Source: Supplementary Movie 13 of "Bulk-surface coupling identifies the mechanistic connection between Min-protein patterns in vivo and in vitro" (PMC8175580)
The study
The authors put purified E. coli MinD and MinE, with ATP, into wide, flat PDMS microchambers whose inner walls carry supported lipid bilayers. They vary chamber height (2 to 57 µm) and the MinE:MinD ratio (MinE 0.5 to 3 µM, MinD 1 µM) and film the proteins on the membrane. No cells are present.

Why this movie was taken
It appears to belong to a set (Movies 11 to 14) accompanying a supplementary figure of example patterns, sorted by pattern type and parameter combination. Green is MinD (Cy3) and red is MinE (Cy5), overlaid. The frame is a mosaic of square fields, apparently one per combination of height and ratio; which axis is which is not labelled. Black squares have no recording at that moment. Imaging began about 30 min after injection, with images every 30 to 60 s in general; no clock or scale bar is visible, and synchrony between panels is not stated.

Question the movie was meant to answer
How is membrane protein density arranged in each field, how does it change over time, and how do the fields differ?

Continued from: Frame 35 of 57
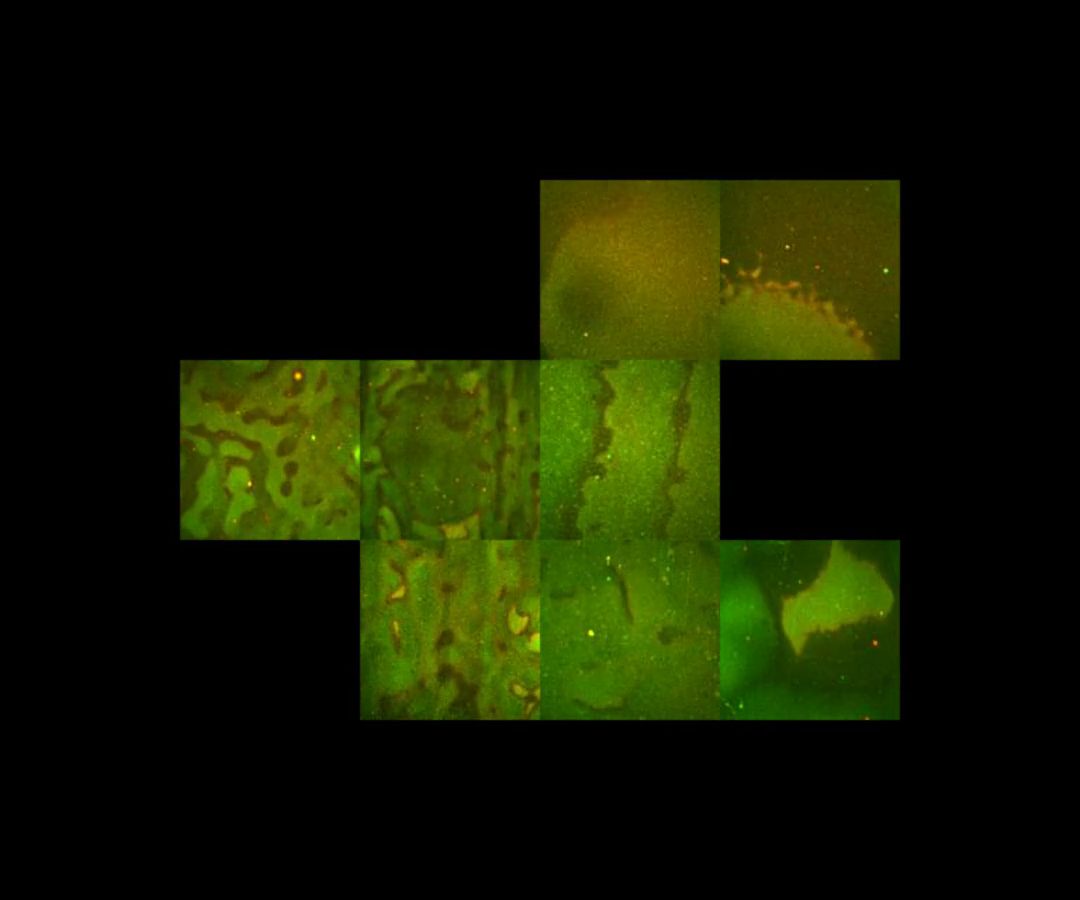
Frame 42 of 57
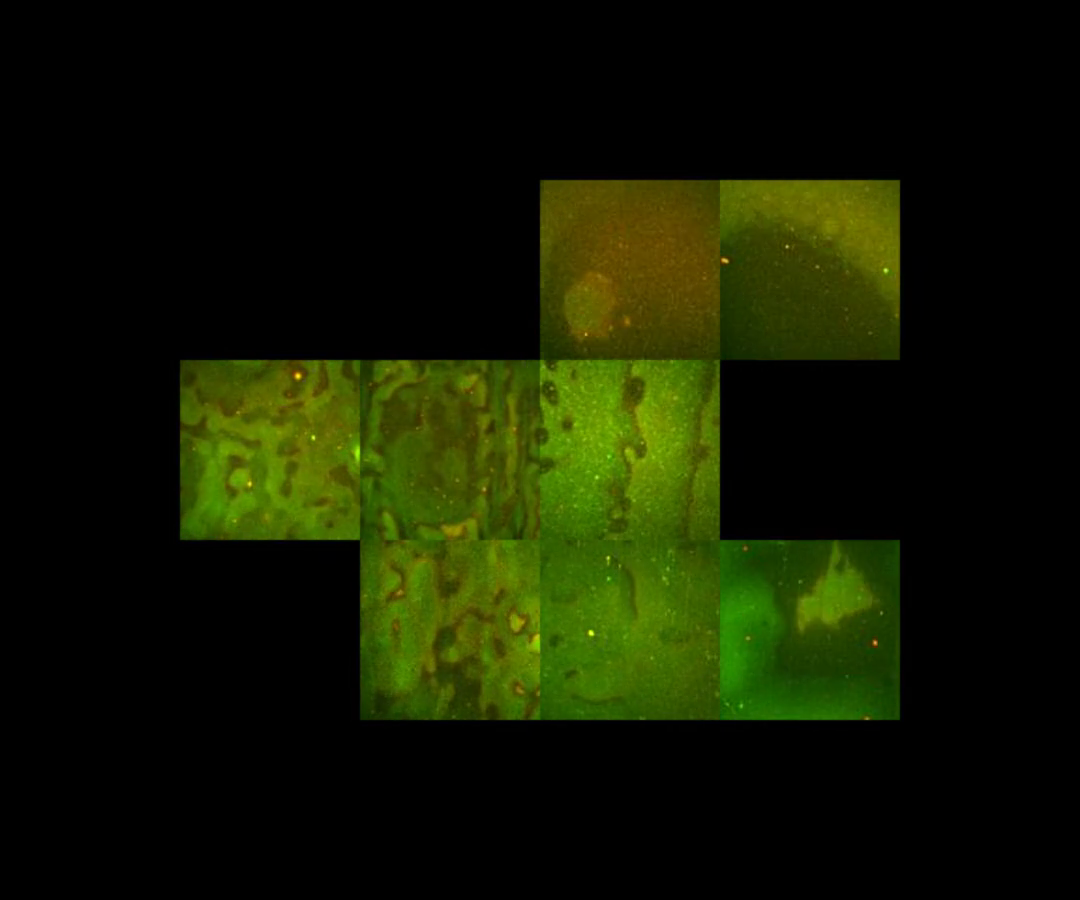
MinD and MinE still cycle together in the oscillating field, but a cycle now takes between six and seven frames, so it has slowed further. MinD reloaded the outer membrane while the last-emptied patch stayed bare, then covered that patch too. Release next ate inward from MinE-enriched edges, leaving the dense remnant near its previous site as MinD returned beside it. Slower ADP-to-ATP recharging or loss of active protein could lengthen the cycle, but neither is shown. The disc reappears slightly faster than every three frames; if it is an undersampled wave closing inward, that means its true cycle has lengthened, not shortened.

In the travelling-band field, both depleted bands creep forward by about 2% of the field per frame. The trailing one breaks into hooks and MinD-filled pockets, and behind it another release zone starts as separate holes. This suggests that local openings may join into a front.

The rounded area that cleared earlier finished reloading with MinD, and depleted patches then spread again from one side, so its clearing was a phase of slow turnover, not permanent loss. The eroding bright domains shrink further as depleted channels extend around reloaded membrane. Crescents drift without rotating.

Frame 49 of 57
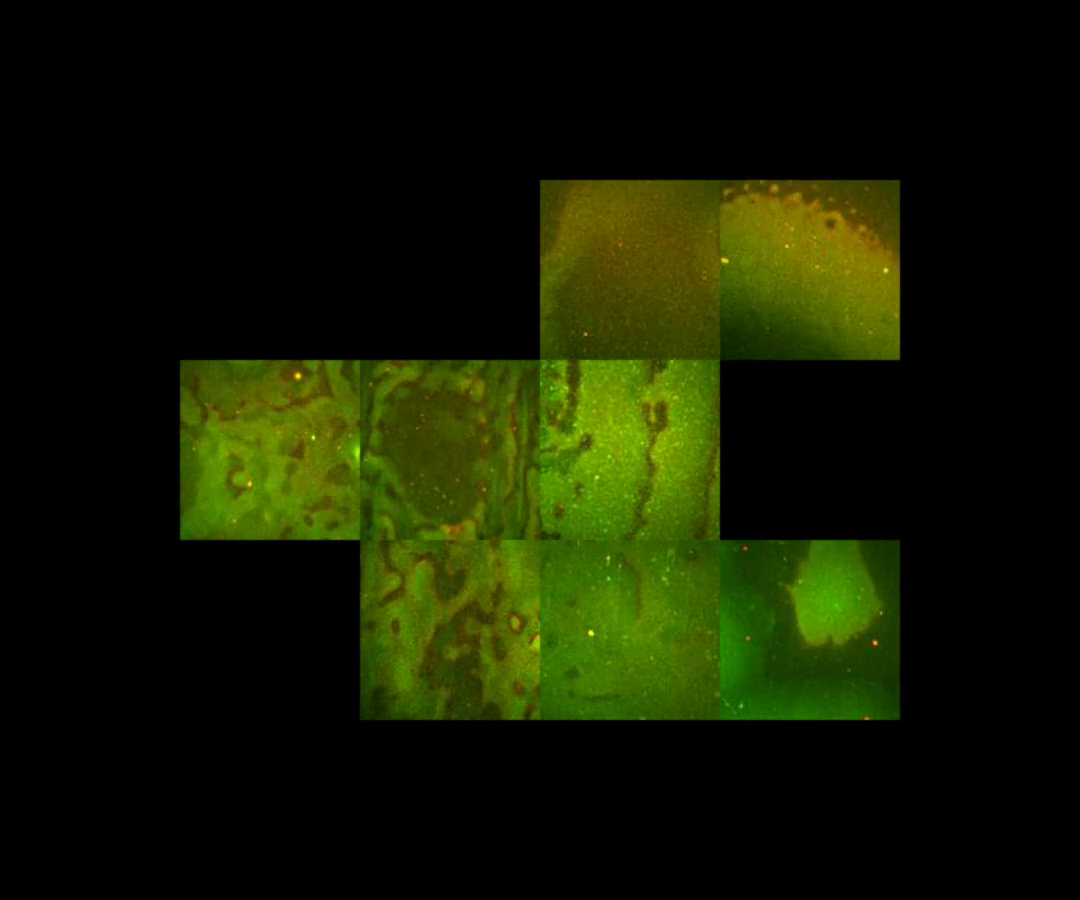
MinD and MinE complete another cycle in the oscillating field, now taking between seven and eight frames, so the slowing continues. MinD reloaded along two adjoining edges, leaving the last-emptied patch bare. Before MinD had fully filled that patch, release began along the same two edges and closed inward behind a MinE-enriched rim. First-loaded membrane thus empties first, and the remnant again sits near its previous site. The fast disc shows no comparable change, but its cycle is too short for these images to follow.

In the travelling-band field, separate holes joined into a strip, supporting my guess that local openings build a front. A hole also opened just ahead of the middle band and linked to it, trapping a dense pocket, so fronts probably advance partly by such mergers.

The rounded area has now emptied again, completing a slow cycle of release, reloading and release. In the labyrinth, MinD partly refilled older channels while a new depleted line formed along one domain. Elsewhere, dense domains erode further as depleted channels connect, while the drifting crescents thin without rotating.

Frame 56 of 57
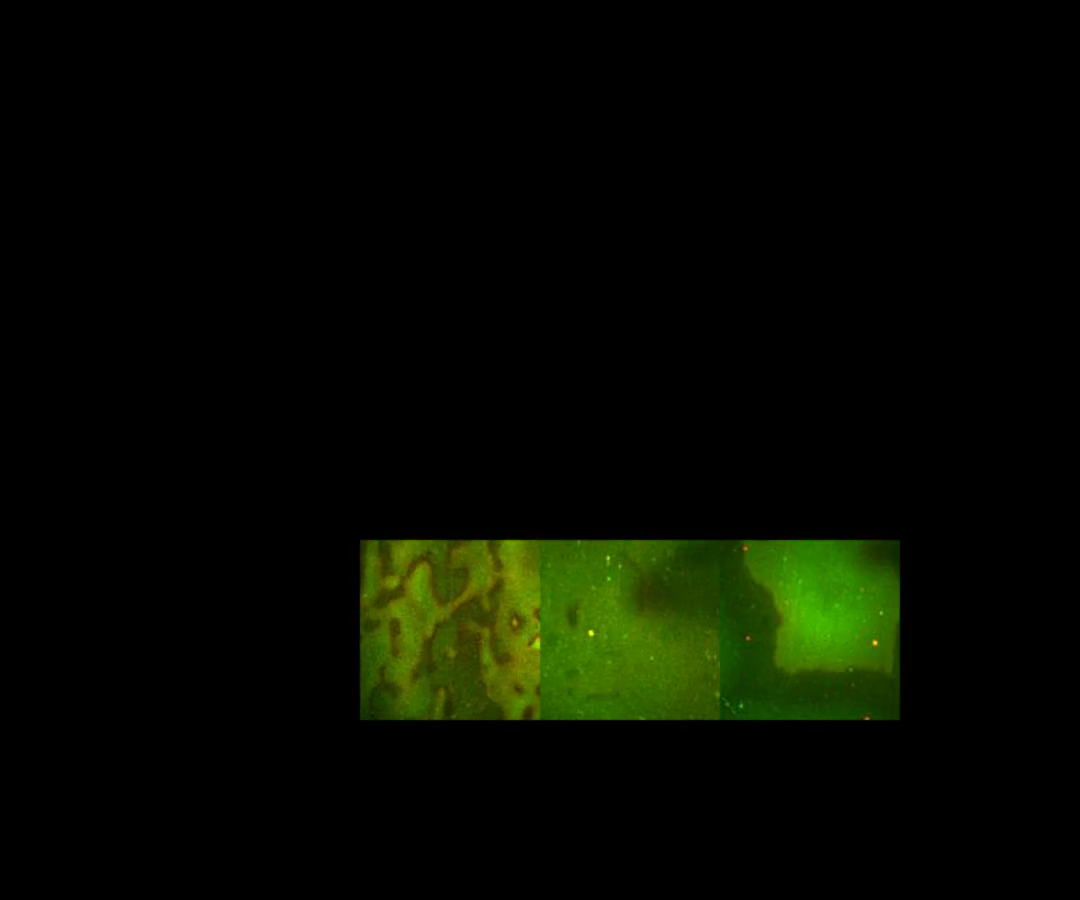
MinD and MinE complete another, still slower cycle in the oscillating field. The dense remnant shrank to MinE-rich slivers while MinD reloaded along the same two edges as before and closed around the last-emptied patch. Before that patch filled, release began at those edges and advanced inward. The dense domain now matches its state eight to nine frames ago, so the period has lengthened again while the spatial order holds.

In the travelling-band field, release consumed the trapped pocket and the middle band crept on, at little more than 1% of the field per frame, until recording stopped. It thinned and broke, and the trailing strip split into holes as MinD refilled behind them. Merged openings therefore do not always make a lasting front.

In the labyrinth that has replaced the eroded bright domains, MinD partly refills depleted interiors, leaving darker channels along the domain edges. The crescents keep fading without rotating, although one new depleted patch opens among them; the blurred shadow there lacks a MinE rim, moves between frames and is probably optical.

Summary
MinD and MinE form patterns by cycling between membrane and solution. From other work, MinD-ATP binds cooperatively and recruits MinE, which triggers hydrolysis and release (PMC8155659). The movie fits this: MinE often marks rims or patches where holes open, and MinD refills them first.

Twelve fields are recorded at frame 1, and most show clear patterns. A broad band is a travelling wave that slows from about a tenth of the field per frame near frame 8 to little more than 1% by frame 55. A small spot appears to grow into a disc about every three frames, but MinE and MinD follow the reverse order there. It is more likely a wave closing inward with a cycle near 1.5 frames, too fast for the images. Its neighbour fits a directional wave with a cycle near 1.6 frames. The oscillating field cycles in about 4.6 frames at first, five by frame 21 and eight to nine by frame 56. Slower fields keep turning over: depletion fronts thin and meet without rotating, one crescent field partly recurs after a dozen frames, and bright domains erode from the start, giving way to a labyrinth by frame 56. Only three fields are still recorded then. There is no clock; if images came every 30 to 60 s, five frames are 2.5 to 5 min.

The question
The movie answers this partly. It shows arrangement and slow change well. Protein density forms labyrinths with MinE-enriched boundaries, holes and crescents that become thin depletion fronts (frames 1, 11, 21), travelling bands (1, 21, 42), a disc (1, 42), and large domains that swap between loaded and empty (1, 11, 42, 56). Fields therefore differ in both geometry and tempo, from cycles of under two frames to slow remodelling. The movie does not show which height or MinE:MinD ratio produces which pattern, because the axes are unlabelled. Sampling cannot settle direction or period in the two fastest fields, and unknown synchrony and fields that stop early limit comparisons of speed.

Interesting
1. The oscillating field slows and coarsens, from many holes and lobes (frames 1, 11) to one large domain (42, 56), and the travelling bands slow too. In the oscillating field the MinE signal falls by nearly half while MinD falls less. ATP depletion or loss of active MinE could do this, but dye bleaching could also lower the signal. I am confident of the slowing, not its cause. Adding ATP regeneration or fresh MinE would test it.

2. Membrane that loads last also empties last, and remnants recur near the same sites. This could be memory carried by MinE build-up or a fixed bilayer defect. I am confident of the order. Tracking the MinE:MinD ratio locally, bleaching bilayer lipids to check fluidity, and resetting the pattern by washout would separate these.

3. Depleted zones narrow in the band field before about frame 17 and in the crescent fronts between frames 21 and 42, but they widen in the field of former bright domains after frame 30. Attachment may gain on release in some chambers and not others. I am moderately confident, since display contrast may vary. Calibrated intensities, MinE addition late in a run, and faster imaging of the disc would test these readings.

